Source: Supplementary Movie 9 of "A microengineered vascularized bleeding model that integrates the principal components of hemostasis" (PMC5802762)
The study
The authors build a microfluidic channel lined with cultured human endothelial cells, open a pneumatic valve in its wall to make a mechanical injury, perfuse human whole blood and film what happens at the wound under different blood conditions.

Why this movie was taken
It tests blood from a patient with hemophilia A (factor VIII deficiency) in the device. Red is anti-CD41, marking platelets; green is fluorescently tagged fibrinogen/fibrin; blue is the endothelial plasma membrane stain (green and blue inferred from the companion movie and figure). A transmitted-light image is overlaid. The horizontal band at the top is the vascular channel; the opening below it is the wound channel, leading to the outlet. Confocal time lapse, about one frame every 10 s; a clock in seconds is printed and reads 2640 s at the end. The movie opens with a title card. No scale bar is seen in the frames supplied; the vascular channel is 150 µm wide by design. Endothelial type and shear rate are not stated for this movie.

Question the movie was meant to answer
How do platelets, fibrin(ogen) and blood flow at the wound behave over time with hemophilia A patient blood?

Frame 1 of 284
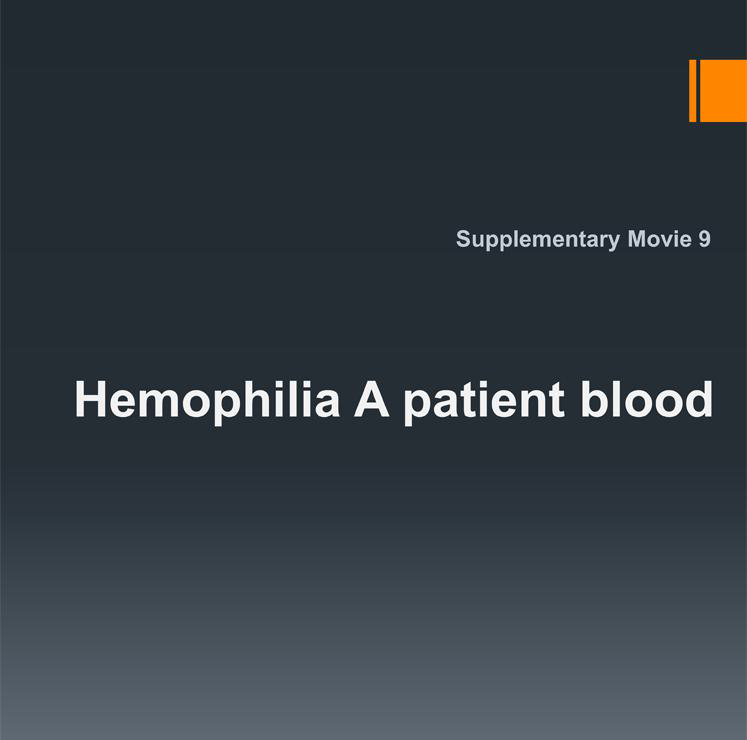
The system is a small engineered vessel in which human endothelial cells line a channel and hold flowing whole blood in a non-clotting state until a valve tears open its wall. Blood can then escape through the wound, and the injured edge exposes whatever lies beneath and between the endothelial cells. In normal hemostasis, platelets adhere there through von Willebrand factor and matrix proteins, activate, and bind one another through fibrinogen bridging the integrin αIIbβ3, whose αIIb chain is the CD41 labelled here. Tissue factor starts a little thrombin; factor VIIIa, as cofactor for factor IXa on activated platelet membranes, then greatly amplifies factor X activation, and the resulting thrombin burst converts fibrinogen into fibrin that stabilises the plug.

Blood from a patient with hemophilia A lacks adequate factor VIII, so the experiment separates these arms: platelets should still be able to adhere, while fibrin formation would be expected to be late or weak, and bleeding perhaps prolonged. How severe this patient's deficiency is, and whether treatment was given, is not stated.

This opening frame is only a title card naming the blood, so it shows no cells, wound or flow; the state of the endothelium and the starting platelet and fibrin signals remain unknown.

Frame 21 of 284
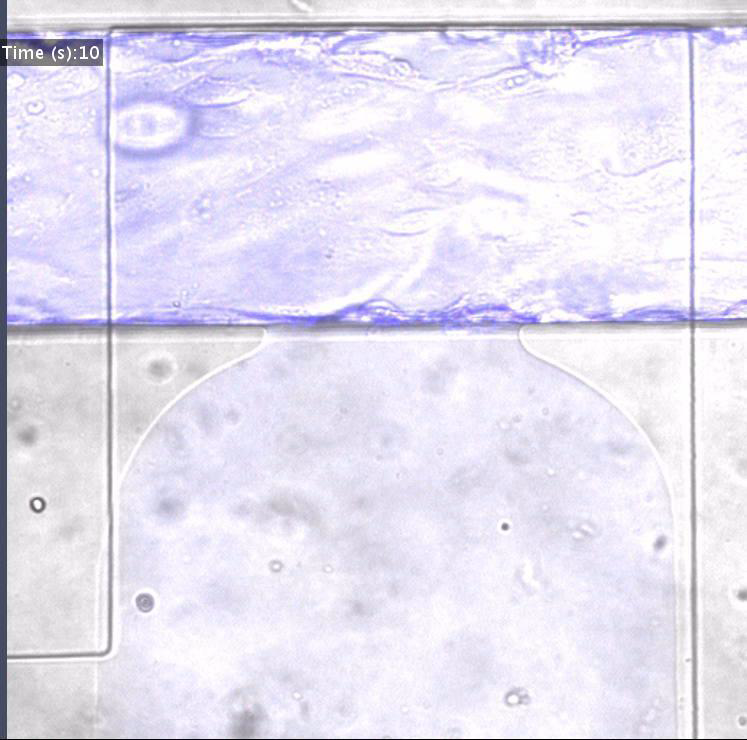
The vessel is seen before blood arrives: endothelial cells line the channel as an elongated sheet, many lying roughly along or oblique to its axis. Across the wound mouth their stained membranes look thicker and more folded than along the intact wall, so these cells may already be stressed or torn. No open gap shows, but a tear outside this plane could be missed, and one frame cannot tell whether the injury has been made. A rounded, blebbed group of cells on the opposite wall also looks unhealthy.

Patient blood does not seem to have arrived at 10 s. Individual endothelial borders stay clear through the lumen, whereas packed red cells would obscure them, and no stream enters the wound channel. Neither the CD41 nor the fibrin(ogen) label stands out anywhere, so no platelet aggregate or fibrin deposit is evident before the challenge.

The cells bridging the mouth matter most, because tearing them exposes adhesive matrix, and perhaps tissue factor. This frame says nothing yet about the factor VIII defect, but provides the reference for signal that accumulates later.

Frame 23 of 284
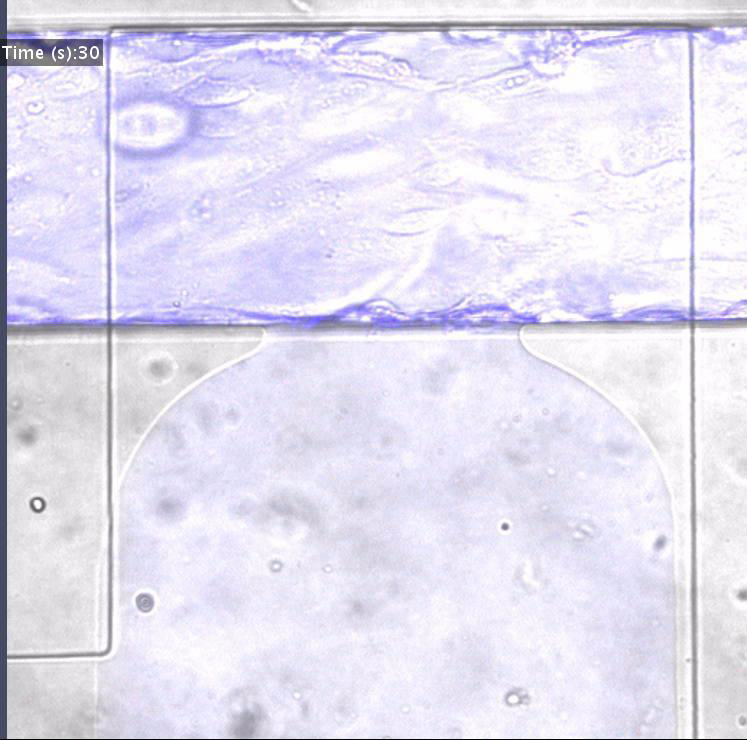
The endothelium at the wound mouth is already being disturbed between 10 and 30 s, while most of the vessel lining holds still. Cells over the mouth shift and flatten along their lumen side, and small membrane-stained tags become clearer where they hang toward the wound channel. The rounded, blebbed cells on the opposite wall also move. Changes confined to these two places point to cells recoiling, contracting or being pulled by fluid after injury, rather than to a quiet barrier; no clear gap is visible in this plane.

No red cells obscure the endothelial borders and nothing streams into the wound channel, so patient blood has probably not arrived yet. Neither CD41 nor fibrin(ogen) signal gathers at the mouth or elsewhere. Without blood, platelets have had no chance to adhere and thrombin generation has not been tested, so the missing fibrin cannot be attributed to factor VIII deficiency. The low background label means that later platelet or fibrin accumulation should stand out.

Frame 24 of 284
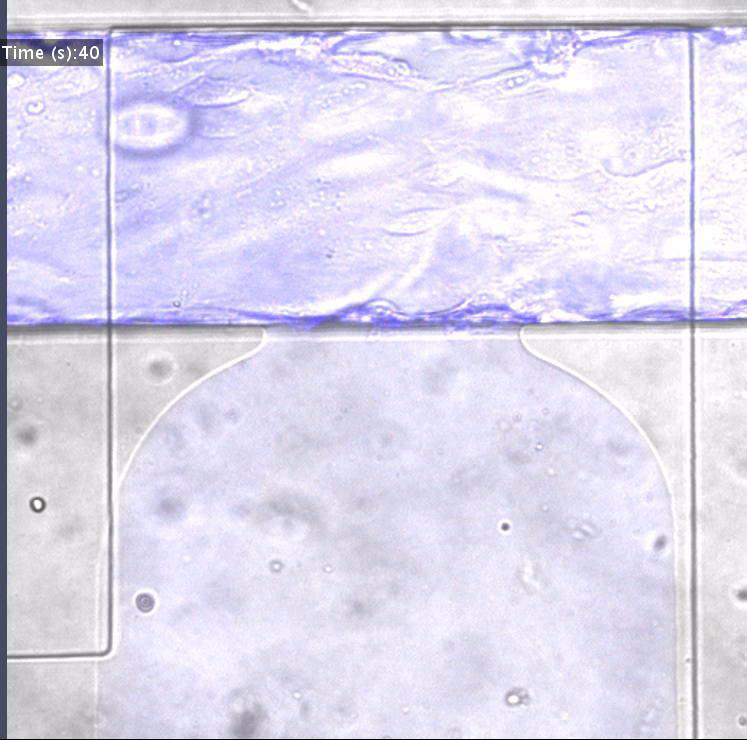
The disturbed lining of the mouth keeps moving between 30 and 40 s, and material now seems to be leaving through the wound. The membrane-stained tags stick out a little farther into the wound channel, and a small new body with faint membrane stain settles near one side, where none lay at 30 s. A shed cell fragment carried out by clear fluid would explain it, so the barrier is probably already open to slow outflow even though no gap is visible in this plane. Older bodies below the mouth hold their places, but they look stuck to the surface and so do not rule out flow.

Red cells still do not veil the endothelial borders, and neither CD41 nor fibrin(ogen) signal gathers at the mouth. Platelets and clotting factors therefore appear not to have met the wound yet, and the factor VIII defect remains untested. The cells elsewhere in the vessel keep their outlines and overlaps, so the damage is local.

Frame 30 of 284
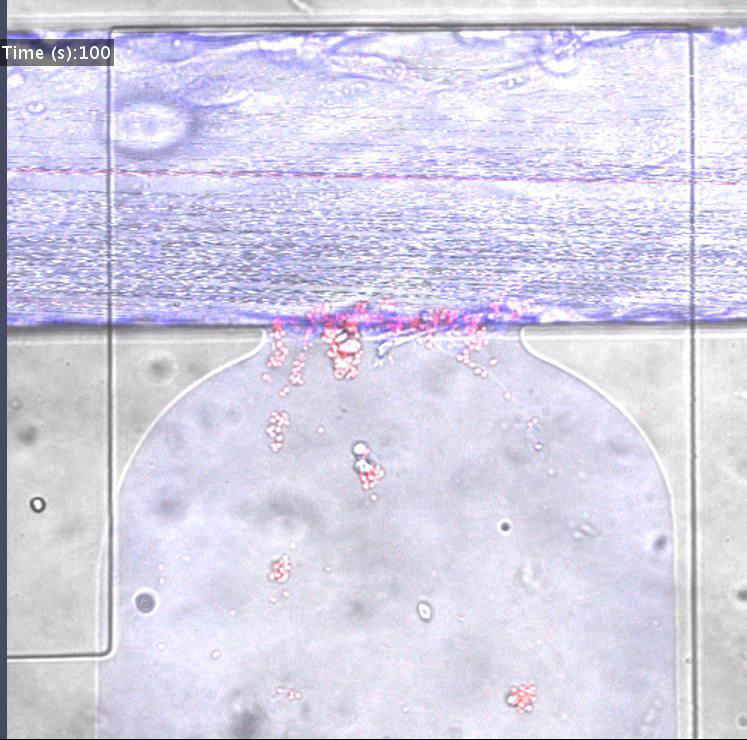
The patient's blood has reached the wound, and its platelets are doing the first step of hemostasis quickly. Platelets and other small bodies race out as short streaks from 60 to 80 s, so the wound is open. CD41-positive platelets gather on the injured edge by 60 s and line up along a thin thread already visible at 50 s, which is probably torn membrane or a stretched protein strand. By 90 s a larger clump sits at the mouth. Capture by von Willebrand factor, matrix or cell remnants needs no factor VIII. Other clusters stay fixed farther down; in a later version of this model the side channel was filled with collagen [PMC13671985], which would anchor them if it was used here.

Many separate, little-smeared red cells and platelets lie below the wound at 90 s, so outflow has probably slowed. At 100 s almost nothing new is passing, although red cells now stream densely along the vessel. The first platelets and torn cells have thus almost shut the wound.

Fibrin(ogen) stays inconspicuous, but this is too early to blame the defect.

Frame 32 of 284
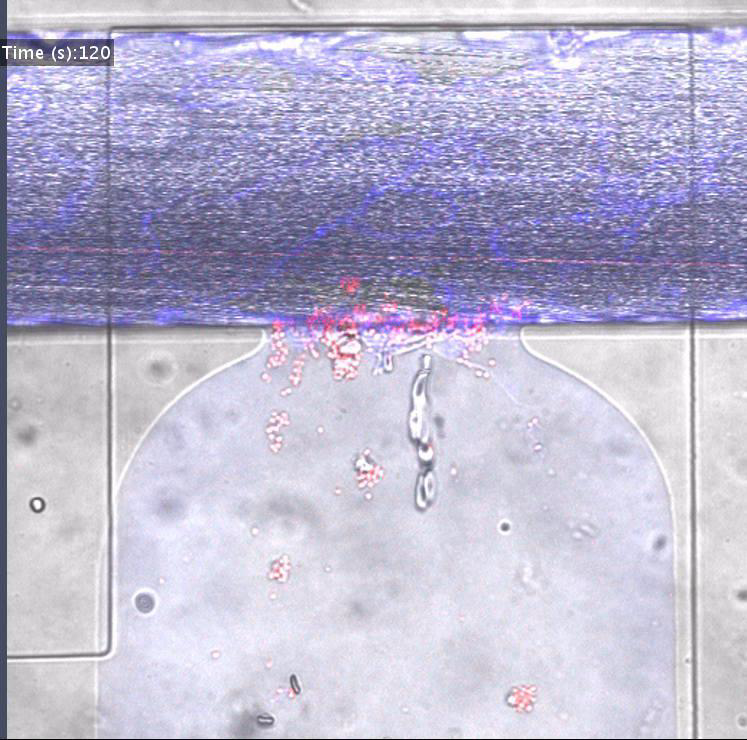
The first platelet plug briefly holds while the vessel fills with nearly full-hematocrit blood. Packed red cells thicken through the lumen between 100 and 120 s, until the far-wall endothelium shows only through its membrane stain, yet at 110 s almost nothing moves through the wound channel. At 120 s a string of elongated bodies trails from the mouth, and two red cells lie farther down. The string is probably red cells squeezing in single file through a small remaining gap, though movement during scanning could stretch them, and torn cell material is possible. The seal is therefore near-complete but fragile, and the first leak has begun.

Platelets hold their main clump and strands, while a small new CD41 cluster forms on the lumen side, suggesting the plug is recruiting from flowing blood. The strand at the opposite edge loses its outermost platelets, so some attachments are weak. Patches that lack membrane stain become visible beside the mouth and on the opposite wall, probably where cells were lost. Fibrin(ogen) shows no definite deposit. At two minutes this still cannot reveal the factor VIII defect.

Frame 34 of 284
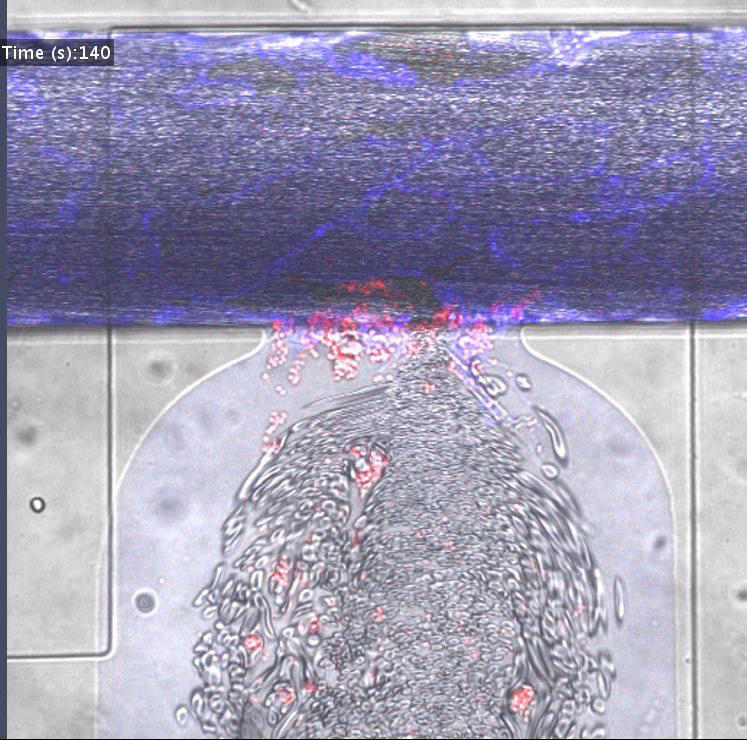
The wound has broken through into open bleeding. Between 120 and 130 s red cells go from a single string to a dense jet that fans down the wound channel, and it is still running at 140 s. The jet leaves through a narrow gap where that string emerged, so the earlier trickle was probably the first leak through a weak spot. Membrane-stained strands swept along its flank suggest torn endothelium or a yielding platelet–cell bridge, although a pressure change or further valve opening could also have done it.

The platelets beside the gap largely hold. The main CD41 clump survives, the lumen-side cluster spreads along the wound edge, and the anchored clusters below split the stream. Adhesion is therefore fairly strong, but platelets have not bridged the opening. Recognisable, slower red cells flank a core blurred by fast flow.

Fibrin(ogen) still shows no clear deposit. Weak fibrin support is plausible, but two minutes may be too early even for normal blood.

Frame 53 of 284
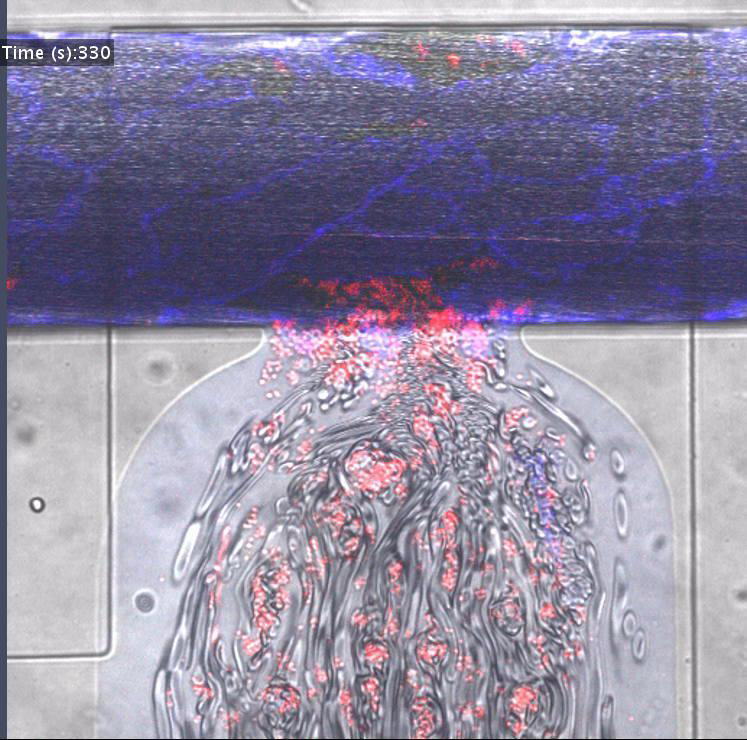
Platelets are now throttling the bleed without stopping it. From 140 to 330 s they thicken along the lumen edge and build into the gap, while anchored clusters multiply and grow down the wound channel. Until about 230 s the escaping core stays fast and blurred; from about 270 s it shortens toward the mouth as red cells draw out into streaks winding between clusters. Those streaks probably mean slower flow, since slower cells are scanned differently, and the growing clusters add resistance.

Fibrin(ogen) marks one small spot on the wound edge at 200 s, overlaps a CD41 cluster by 270–300 s, then is gone at 330 s. That cluster probably embolised, as a platelet mass lacking fibrin support might, but normal plugs shed pieces too. No lasting fibrin appears at the wound, consistent with weak thrombin generation.

Platelets also settle on the faint patches near the opposite wall, which may be bare spots coated with fibrinogen. The torn membrane strand has lodged downstream.

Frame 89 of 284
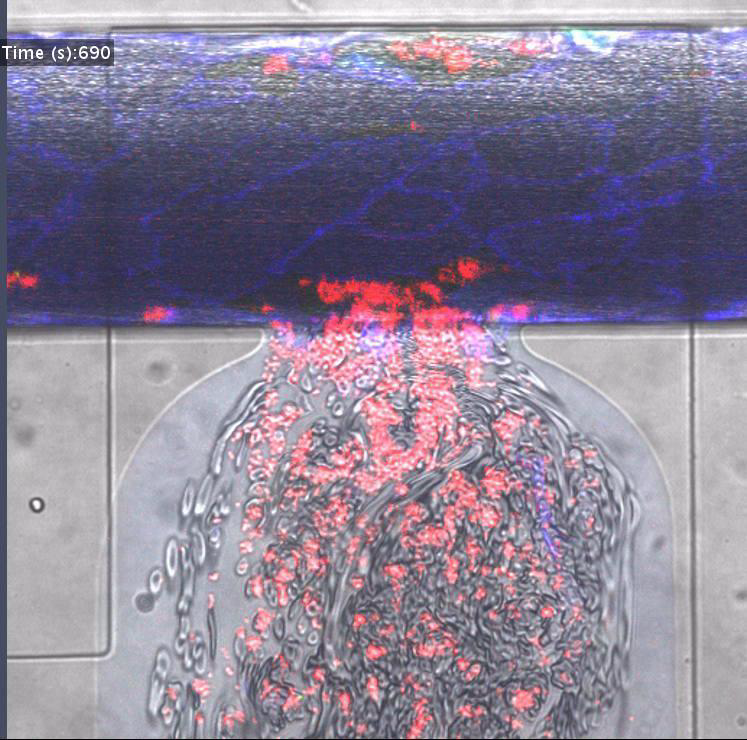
Platelets are turning scattered clusters into a connected but leaky plug. The column descending from the wound mouth joins the large cluster beneath it by 390–450 s, forming a hook that shuts off the oblique stream by 510 s. Red cells then escape mainly around the hook's other flank and obliquely beneath it. By 690 s, a stream of red cells runs again along the obstructed side, so the growing plug reroutes bleeding rather than ending it.

Farther down, many red cells become individually recognisable and packed between CD41 clusters, suggesting slowing or trapping by added resistance. The lumen-side platelets become denser, through recruitment and perhaps contraction, and new clusters form along the vessel wall.

Fibrin(ogen) stays inconspicuous at the wound at 11.5 min, but builds up at one spot on the opposite wall. Local endothelial damage could bind fibrinogen or start clotting there; the label cannot separate these. Platelet growth without evident wound fibrin fits deficient factor VIII-dependent thrombin amplification, though a normal-blood comparison is needed.

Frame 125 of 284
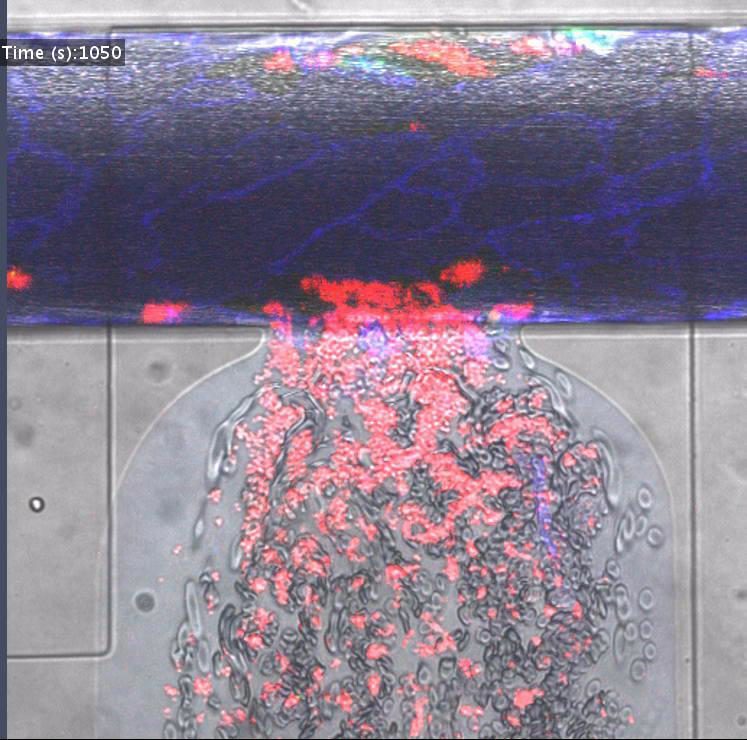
Platelets are closing the fast escape routes one by one, yet the plug still leaks. The oblique stream beneath the hook fades from 690 to 810 s as CD41 clusters merge across its path, and the narrow cleft through the platelet mass at the mouth fills in. By 870 s few streaks remain, and bleeding looks slowest. At 930 s, red cells again stream through the plug's other flank, and drawn-out cells still thread there at 1050 s. Pressure probably reopens weak paths between platelets, or pieces of the plug give way.

Below the hook, cell-poor gaps replace dense streams, perhaps because platelets hold back red cells while plasma seeps through. Beyond the membrane strand, red cells look rounded and individually distinct, suggesting slow or trapped blood.

Fibrin(ogen) expands several-fold on the opposite wall, mostly over membrane-stained cells beside a bare patch filled with platelets, and it tinges a platelet cluster at one wound edge. No obvious network reinforces the plug at 17.5 min. A platelet-rich, repeatedly leaking plug fits impaired thrombin amplification, without proving it.

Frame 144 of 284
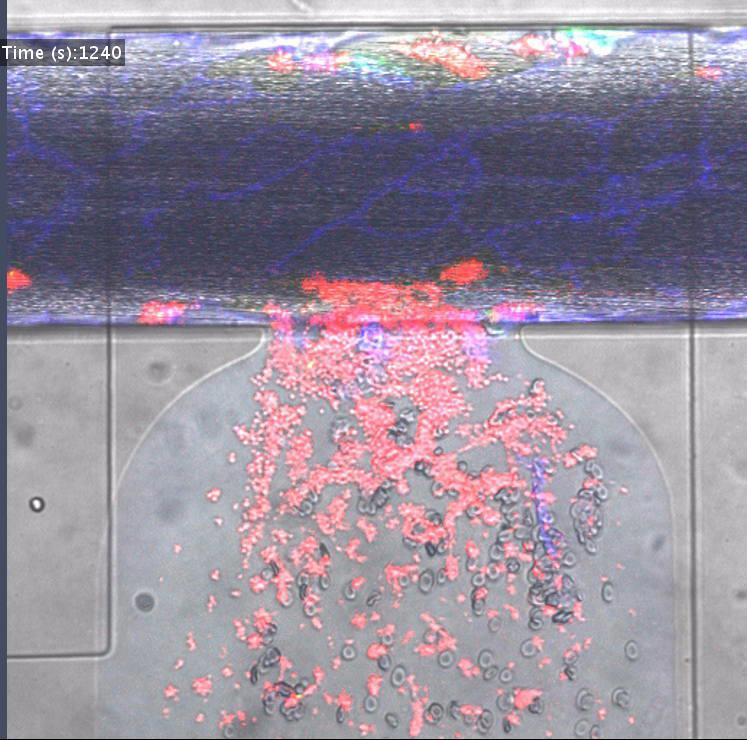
Red-cell escape has nearly stopped for the first time since the jet broke through, about 20 min after the blood run began. Drawn-out red cells still skirt one flank until about 1190 s and the other until 1210 s, but both streams are gone at 1240 s, when red cells cover about 1% of the channel below the plug against about 12% at 1200 s.

The plug itself does not visibly grow to explain this. CD41 clusters stay in place and their area at the mouth is flat from about 1100 s. The vessel's blood, however, thins toward the opposite wall from about 1160 s, before escape falls. Fewer red cells arriving, or lower pressure, probably helped, although a small gap closing between platelets could escape notice.

The crowded red cells downstream clear mostly between 1210 and 1240 s, leaving scattered cells and some lodged by platelet clusters and the membrane strand. Most were therefore slowed rather than firmly trapped, and plasma still seeps through.

Fibrin(ogen) appears as small spots on platelets near the mouth and farther down, without a visible network. Whether this lull would last as a seal is untested.

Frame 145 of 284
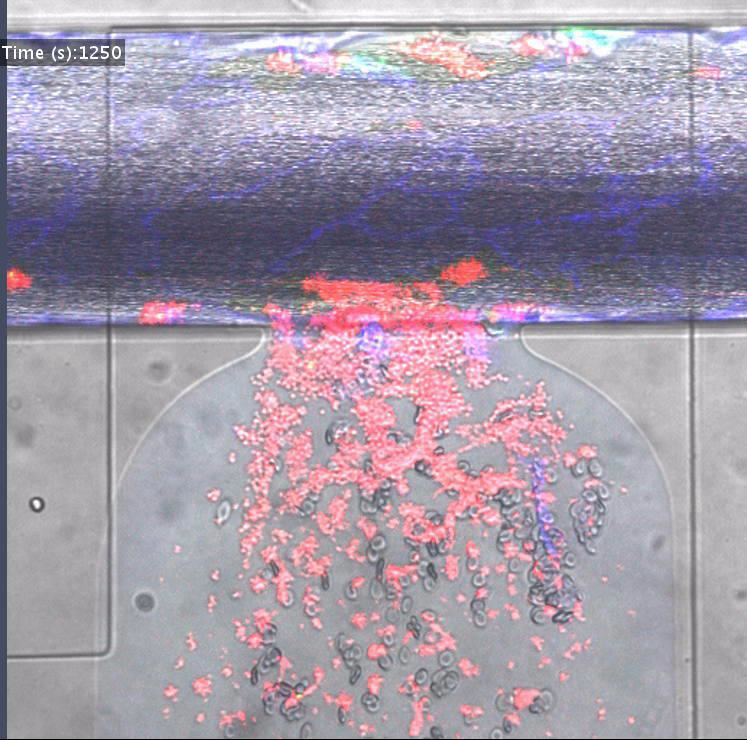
The blood supplied to the vessel is becoming uneven, while the platelet plug holds. Between 1240 and 1250 s, red cells thin across the half of the lumen away from the wound, leaving their densest stream nearer the wound side. Endothelial borders and wall-bound platelets keep their places, so a change in the blood explains this better than a focus shift. Red cells may be settling upstream, or the supply may be running low or being diluted. This strengthens the caution that lower local hematocrit, and not sealing alone, may contribute to the reduced escape.

CD41 clusters at the mouth and in the hook barely change, and no jet reopens. Loose red cells below take new positions and a few appear beside the plug's flank, whereas those around the membrane strand mostly stay lodged. Slow seepage thus probably continues. Fibrin(ogen) remains as sparse spots, without a visible network.

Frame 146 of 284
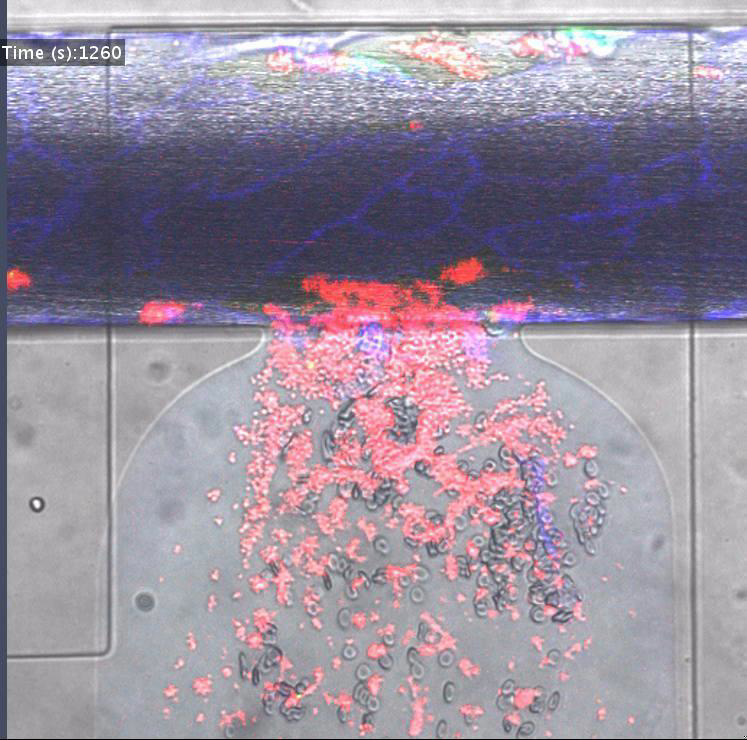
A few red cells begin to enter the platelet plug again as the vessel's blood partly thickens. Between 1250 and 1260 s the dense red-cell stream widens from the wound-side half across most of the lumen, but a sparse layer remains along the opposite wall. The mid-lumen dilution was therefore momentary, which argues against a supply simply running out; red cells that had settled upstream may have been carried in unevenly.

Within the same 10 s, red cells bunch in the pockets beside and inside the hook just below the mouth, and some more gather against the membrane strand. They keep individual outlines rather than blurring into a jet, so they are probably seeping slowly through pores left between CD41 clusters, which hold their places. Farther down the channel red cells stay sparse, so this is a local trickle and not yet renewed bleeding. Its timing fits the idea that the lull at 1240 s was due partly to fewer red cells arriving.

Fibrin(ogen) remains as sparse spots, with no visible network closing those pores.

